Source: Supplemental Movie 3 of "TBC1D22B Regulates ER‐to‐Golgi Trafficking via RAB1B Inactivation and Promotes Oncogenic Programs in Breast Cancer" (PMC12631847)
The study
The authors ask what TBC1D22B does in membrane trafficking, using the RUSH assay in human BT549 breast cancer cells. A fluorescent cargo (SBP-EGFP-GPI) is held in the ER by a streptavidin-KDEL hook; adding biotin frees it all at once.

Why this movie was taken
It is one of three live RUSH movies: reporter alone, with mCherry-TBC1D22B, or, here, with mCherry-RQ, a mutant with both catalytic residues (R274, Q309) changed to alanine. The single grey channel shows GFP-GPI fluorescence; mCherry and organelle markers are not shown. Spinning-disk microscopy, 60x objective. The printed clock, read as hours:minutes, runs from -00:03 to 01:19, about 1 min per frame; biotin is added at 0. No scale bar is given.

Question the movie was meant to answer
Where is the GFP-GPI cargo before and after biotin, and when does its distribution change in a cell expressing the mutant?

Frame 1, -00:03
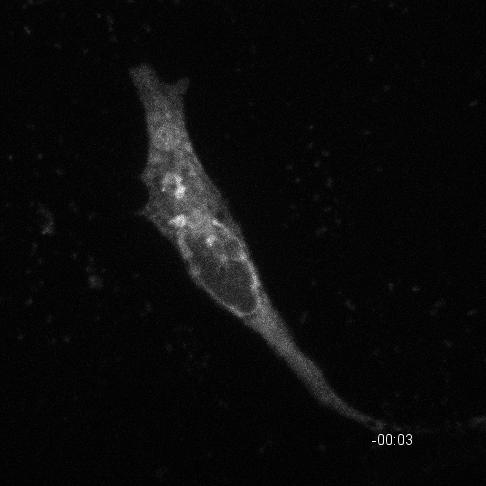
This breast cancer cell is holding its secretory cargo in the ER, before biotin is added. The streptavidin-KDEL hook stays in the ER and grips the SBP tag on EGFP-GPI, a lipid-anchored protein that faces the ER lumen. Biotin takes over the streptavidin sites, so the freed cargo can leave as one wave. In other RUSH work, GPI cargo then gathers in the Golgi, but the delay varies widely between cells, from about 10 minutes to an hour or more, largely because biotin enters slowly and abundant hook needs more of it (PMC12708715). From the Golgi, carriers take it to the plasma membrane.

Rab GTPases direct much of this traffic, and RabGAPs such as TBC1D22B switch them off by speeding GTP hydrolysis. The RQ mutant lacks the arginine and glutamine that do this, so the cell tests whether any effect of TBC1D22B on export needs its catalysis.

GFP-GPI outlines the nuclear envelope, which is continuous with the ER, and fills the cytoplasm out into both processes, while the nuclear interior stays dim; no distinct cell-surface rim stands out. Retention is therefore mostly working. Several brighter clumps beside and over the nucleus are already present: they may be dense ER, aggregated cargo, or a little that leaked to the Golgi, and without markers I cannot tell. They set the baseline for judging later Golgi arrival.

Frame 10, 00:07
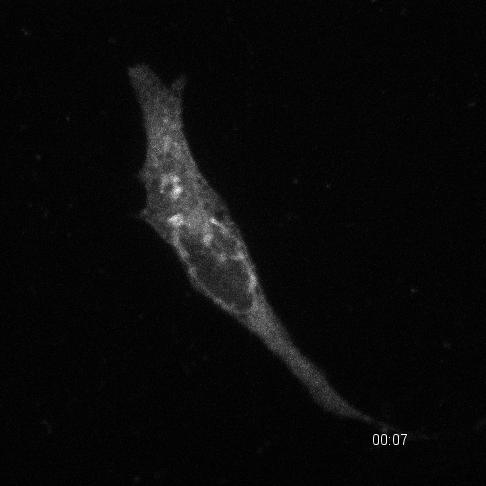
Seven minutes after biotin, most GFP-GPI is still in the ER. The cargo keeps lining the nuclear envelope and filling the cytoplasm into both processes, and neither a new Golgi-like cluster nor a surface rim has formed.

Unhooking is probably under way but invisible here, because freed and held cargo look the same until they leave the ER. Biotin must first cross the membranes and displace the SBP tag. In other mammalian cells, GPI proteins then need their anchor trimmed so that p24 receptors can load them at COPII exit sites. A lag of this length is ordinary in RUSH, so it does not by itself show that the RQ mutant slows export.

The clumps beside and over the nucleus keep nearly the same shape and place and do not clearly brighten. They are therefore stable structures present before release, not arriving cargo; whether any is Golgi remains open.

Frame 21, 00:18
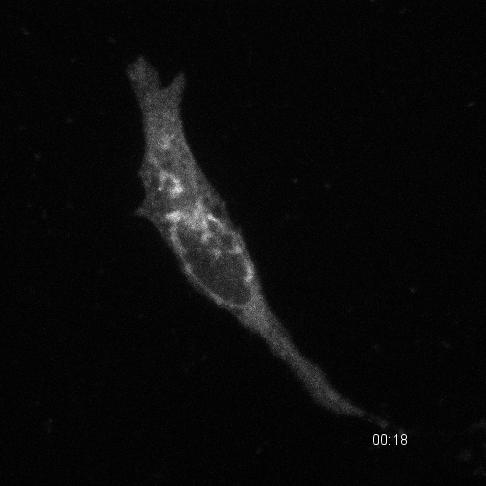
Freed cargo has probably begun reaching the Golgi. GFP-GPI now concentrates just outside the nuclear pole facing the forked process, between the old clumps there. At 7 minutes this region held only a faint haze. It brightened gradually, most clearly after about 14 minutes, and by 18 minutes it is an irregular patch with a short extension pointing away from the nucleus.

A juxtanuclear site is where microtubule motors usually deliver ER-derived carriers and gather Golgi stacks, so cargo arrival fits best. Without a Golgi marker, local ER crowding or a small focus shift remains possible, though the neighbouring clumps do not brighten in step. That makes those clumps less likely to be the main destination.

Export is far from complete: the nuclear envelope and both processes still carry GFP-GPI, and no surface rim is evident. The catalytically dead mutant therefore does not appear to block ER exit outright, but judging its speed needs the control cell.

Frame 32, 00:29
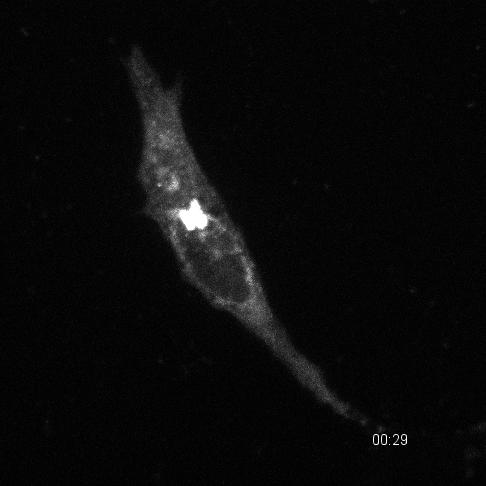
The cell is now moving its cargo from the ER to the Golgi in bulk. GFP-GPI rose only slowly at the juxtanuclear patch until about 24 minutes, then surged, forming a compact, lobed cluster that saturates the image by 27 minutes. The cluster keeps the patch's position and its extension away from the nucleus, which strengthens the Golgi reading. Saturation hides any later filling.

The nuclear envelope and both processes dim over the same minutes, as expected if cargo spread through a large ER is packed into a small organelle. Faint puncta around 25 minutes may be ER exit sites or carriers. The older clumps also fade, so they are more likely dense ER holding releasable cargo than Golgi.

The abrupt rise after a long lag suggests that unhooking or anchor processing set the pace, though this is a guess. The mutant clearly permits ER-to-Golgi transport; no surface rim is visible yet.

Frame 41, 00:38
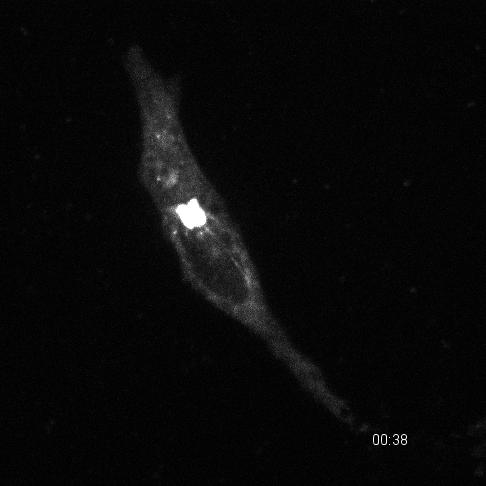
The cell keeps draining its ER into the Golgi, and small cargo-bearing structures now stand out around it. GFP-GPI dims further along the nuclear envelope and in both processes, without an abrupt step, so the fast phase of export is probably past. The Golgi cluster stays in place while the gaps between its lobes fill in. Continued loading or tighter packing of stacks could do this, but saturation also broadens the apparent outline and hides whether its content is still rising.

From about 32 minutes, puncta appear in the forked process, and by 38 minutes several dots and short streaks lie between the Golgi and nucleus. At 37 minutes a thin, short streak also reaches out from the Golgi on its side away from the nucleus, and it is gone a minute later. It may be a brief Golgi tubule or a carrier passing close by. The dots may be late ER-to-Golgi carriers, ER exit sites unmasked by the fading ER, or the first post-Golgi carriers; one-minute sampling does not reveal their direction.

No surface rim has formed, so delivery to the plasma membrane is not yet detectable. Whether the mutant delays Golgi exit cannot be judged without the control.

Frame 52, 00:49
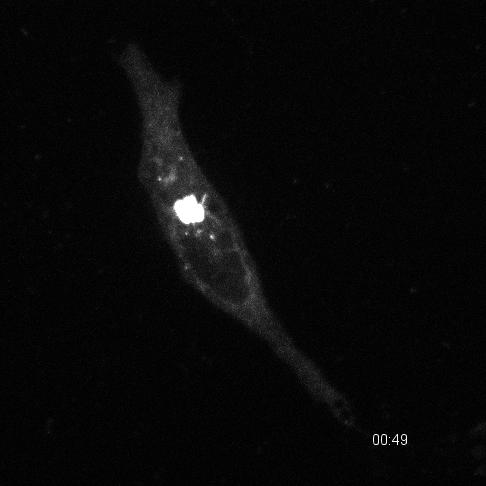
The Golgi may now be starting to send cargo onward. At 48 and 49 minutes it bears a thin, straight GFP-GPI tubule on the side away from the nucleus, pointing toward the forked process. Only a stub was there at 47 minutes, and nothing distinct at 46. In other mammalian cells, motors pull such tubules from the trans-Golgi along microtubules, and they detach as carriers bound for the plasma membrane. With two clear frames I cannot see detachment, so a tubule linking Golgi elements, or one arriving from the ER, also remains possible. It leaves the same side of the Golgi as the brief streak at 37 minutes, which makes a chance arrival less likely.

The Golgi cluster otherwise stays in place, and its pointed lobe becomes blunter after about 44 minutes, while the ER loses a little more cargo.

The brightest dot near the nucleus creeps toward the Golgi, closing more than a third of the distance between 40 and 49 minutes. That is slow for a motor-driven carrier, so it is more likely an outlying Golgi element or a late ER-to-Golgi intermediate being gathered in than a fixed ER exit site. No surface rim has appeared, so any delivery to the plasma membrane is still too small to detect.

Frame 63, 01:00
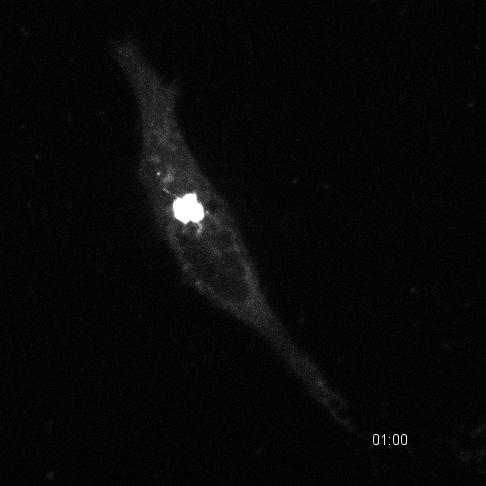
The Golgi is repeatedly extending and losing cargo-filled tubules, so its membrane is active even though onward delivery remains unproven. The first tubule lasts until about 54 minutes, lengthening and shortening from the same base, and is gone by 56. That persistence argues against an ER carrier caught arriving. From about 58 minutes a new straight tubule points toward the older clumps, clearest at 60, when a short curved one also extends toward the nucleus. Motors probably pull these along microtubules, but no fragment is seen detaching, so retraction is as likely as fission at this sampling rate.

Dots between Golgi and nucleus become fewer. The brightest moves on toward the Golgi, comes up beside a neighbouring dot at 53 minutes and is no longer separate by 55, while that neighbour stays just outside the Golgi. The two have probably merged or come too close to resolve, as late intermediates or outlying Golgi elements would; loss of focus is possible.

The ER changes little and still holds some GFP-GPI, perhaps poorly releasable or newly made cargo. With the Golgi still saturated and no surface rim, net Golgi emptying is not detectable an hour after biotin.

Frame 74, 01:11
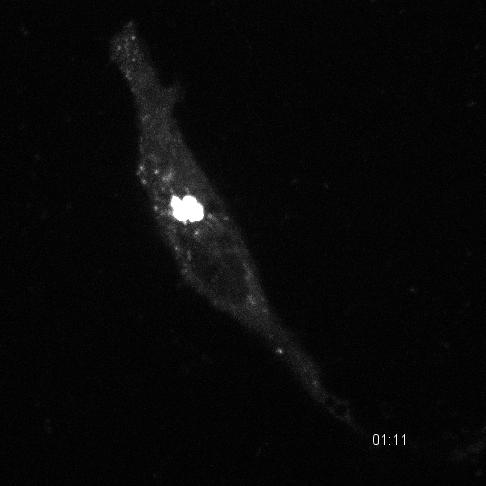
The Golgi now appears to be sending cargo outward in carriers. Until about 64 minutes it only made and lost short tubules. From 65 minutes one of them grows toward the older clumps, gains a bright tip and by 66 to 67 minutes hooks over. A thin neck still seems to join it to the Golgi, and at 69 minutes a short stalk with a swollen tip is plainly attached, so this is an extension rather than a released carrier.

At 69 minutes a longer tubule also runs from the Golgi alongside the nucleus. A minute later it is gone, and an elongated piece of GFP-GPI membrane lies along its former course, separated from the Golgi by a gap no brighter than the cytoplasm. That favours fission, although the tubule could have retracted beside an unrelated carrier.

Over the same minutes, puncta more than double in number between 68 and 70 minutes, near the cell margin and at the forked process tip, far from the Golgi. A bright dot in the opposite process lies farther outward at 70 and 71 than at 69 minutes, if it is the same one. Motors probably carry these along microtubules toward the plasma membrane. Endosomes are less likely, since no surface rim preceded them.

No rim or fusion is evident yet, and saturation hides any Golgi loss. The mutant permits apparent Golgi exit; whether it is late requires the control.

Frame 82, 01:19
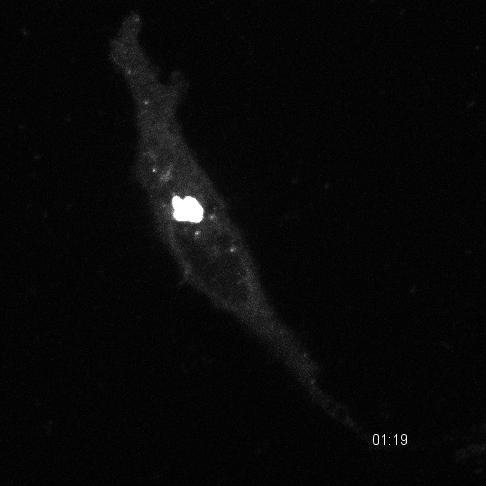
The burst of peripheral carriers subsides, while the Golgi keeps a large store of cargo. Puncta are plentiful along the margin and forked process at 72 minutes, thin out by 75 and are sparse at 79. Fusion with the plasma membrane would remove them and dilute GFP-GPI across the surface, but I see no fusion flash or clear rim, and the cell margin is no brighter at 79 minutes than before the burst. Dots near the Golgi stay sharp, so focus loss alone is an unlikely explanation, though peripheral carriers could have left the focal plane.

The Golgi extends another tubule toward the older clumps from 72 to 77 minutes, then loses it by 78 without visible fission.

The bright dot in the opposite process turns round. If it is one object, it now travels mostly inward, reaching the nucleus's side by 78 to 79 minutes, so it may be an endosome or a bidirectional carrier.

In this cell, cargo surged into the Golgi at 24 to 27 minutes and apparently began leaving in bulk around 69 to 70. Saturation hides how much left. In the two fully visible reporter-only cells of the companion movie, cargo filled out the cell surface within about half an hour of Golgi filling and the Golgi then faded. Neither has happened here after more than 50 minutes, which hints at slow Golgi exit, but one cell cannot establish it.

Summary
In RUSH, streptavidin-KDEL holds SBP-EGFP-GPI in the ER until biotin displaces it and frees the cargo as one wave. At -00:03 this breast cancer cell retained cargo along the nuclear envelope and throughout its cytoplasm, with brighter clumps already present. Little changed by 7 minutes. A juxtanuclear patch brightened gradually, most clearly after about 14 minutes, then surged into a saturated, Golgi-like cluster at 24 to 27 minutes while the ER dimmed, as expected if dispersed cargo is packed into a small organelle. A brief streak reached out from the cluster at 37 minutes, and from about 48 minutes it repeatedly extended and lost tubules. One tubule apparently separated between 69 and 70 minutes, as puncta more than doubled near the cell margin, probably as carriers leaving the Golgi. They thinned out by 75 minutes and were sparse at 79, when the cluster still held much cargo and the margin was no brighter than before. Arrival at the plasma membrane was therefore not shown.

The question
The movie answers it partly. Cargo is mainly in the ER before biotin (-00:03) and still mainly there at 7 minutes. A Golgi-like patch is recognisable at 18 minutes, bulk transfer occurs at 24 to 27, and the cluster dominates at 38, 60 and 79. Probable bulk Golgi exit begins near 69 to 70 minutes, the least certain of these times. Location alone identifies the Golgi, saturation hides its content, and surface delivery is undetected. The catalytically dead mutant, if this file is indeed the mutant movie, permits ER-to-Golgi transport.

The companion movies give a rough comparison. Two reporter-only cells filled their Golgi at about 11 and 28 minutes, so the mutant cell falls within that range. The cell with wild-type TBC1D22B did so only at about 55 to 60 minutes, which would fit a delay that needs catalysis. Both control cells then showed cargo across the surface within about half an hour, followed by Golgi fading; the mutant cell showed neither in more than 50 minutes. With one or two cells per condition, none of these differences is established.

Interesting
1. Cargo arrives slowly, then abruptly at 24 to 27 minutes. Biotin entry may set this lag: with the same GPI reporter in other cells, slow biotin uptake makes release vary widely from cell to cell, and a more permeable biotin ester largely removes the variation (PMC12708715). Anchor remodelling or p24 loading could add to it, and saturation exaggerates the jump. I am fairly sure of the lag and unsure of its cause. Repeating the assay with the ester, unsaturated and beside a non-GPI cargo, would test this.

2. The Golgi extends tubules for about 20 minutes before any apparent separation. Fission may limit export, or many carriers may be too small or fast to see. In HeLa cells, blocking myosin II leaves another GPI cargo in tubules still joined to the Golgi (PMC6605799). I have moderate confidence in the tubules and low confidence in the limit. Imaging every second with a trans-Golgi marker, with and without myosin II or protein kinase D inhibition, would help.

3. The forked process advances, fastest between about 65 and 75 minutes, as carriers appear at its tip, and the Golgi lies on that side of the nucleus. The opposite process looks thinner mainly because its ER cargo fades; any retraction is small. The cell may be directing secretion toward its advancing end. I am fairly sure of the advance and speculative about secretion. Longer tracking, surface anti-GFP staining and microtubule disruption would test it.

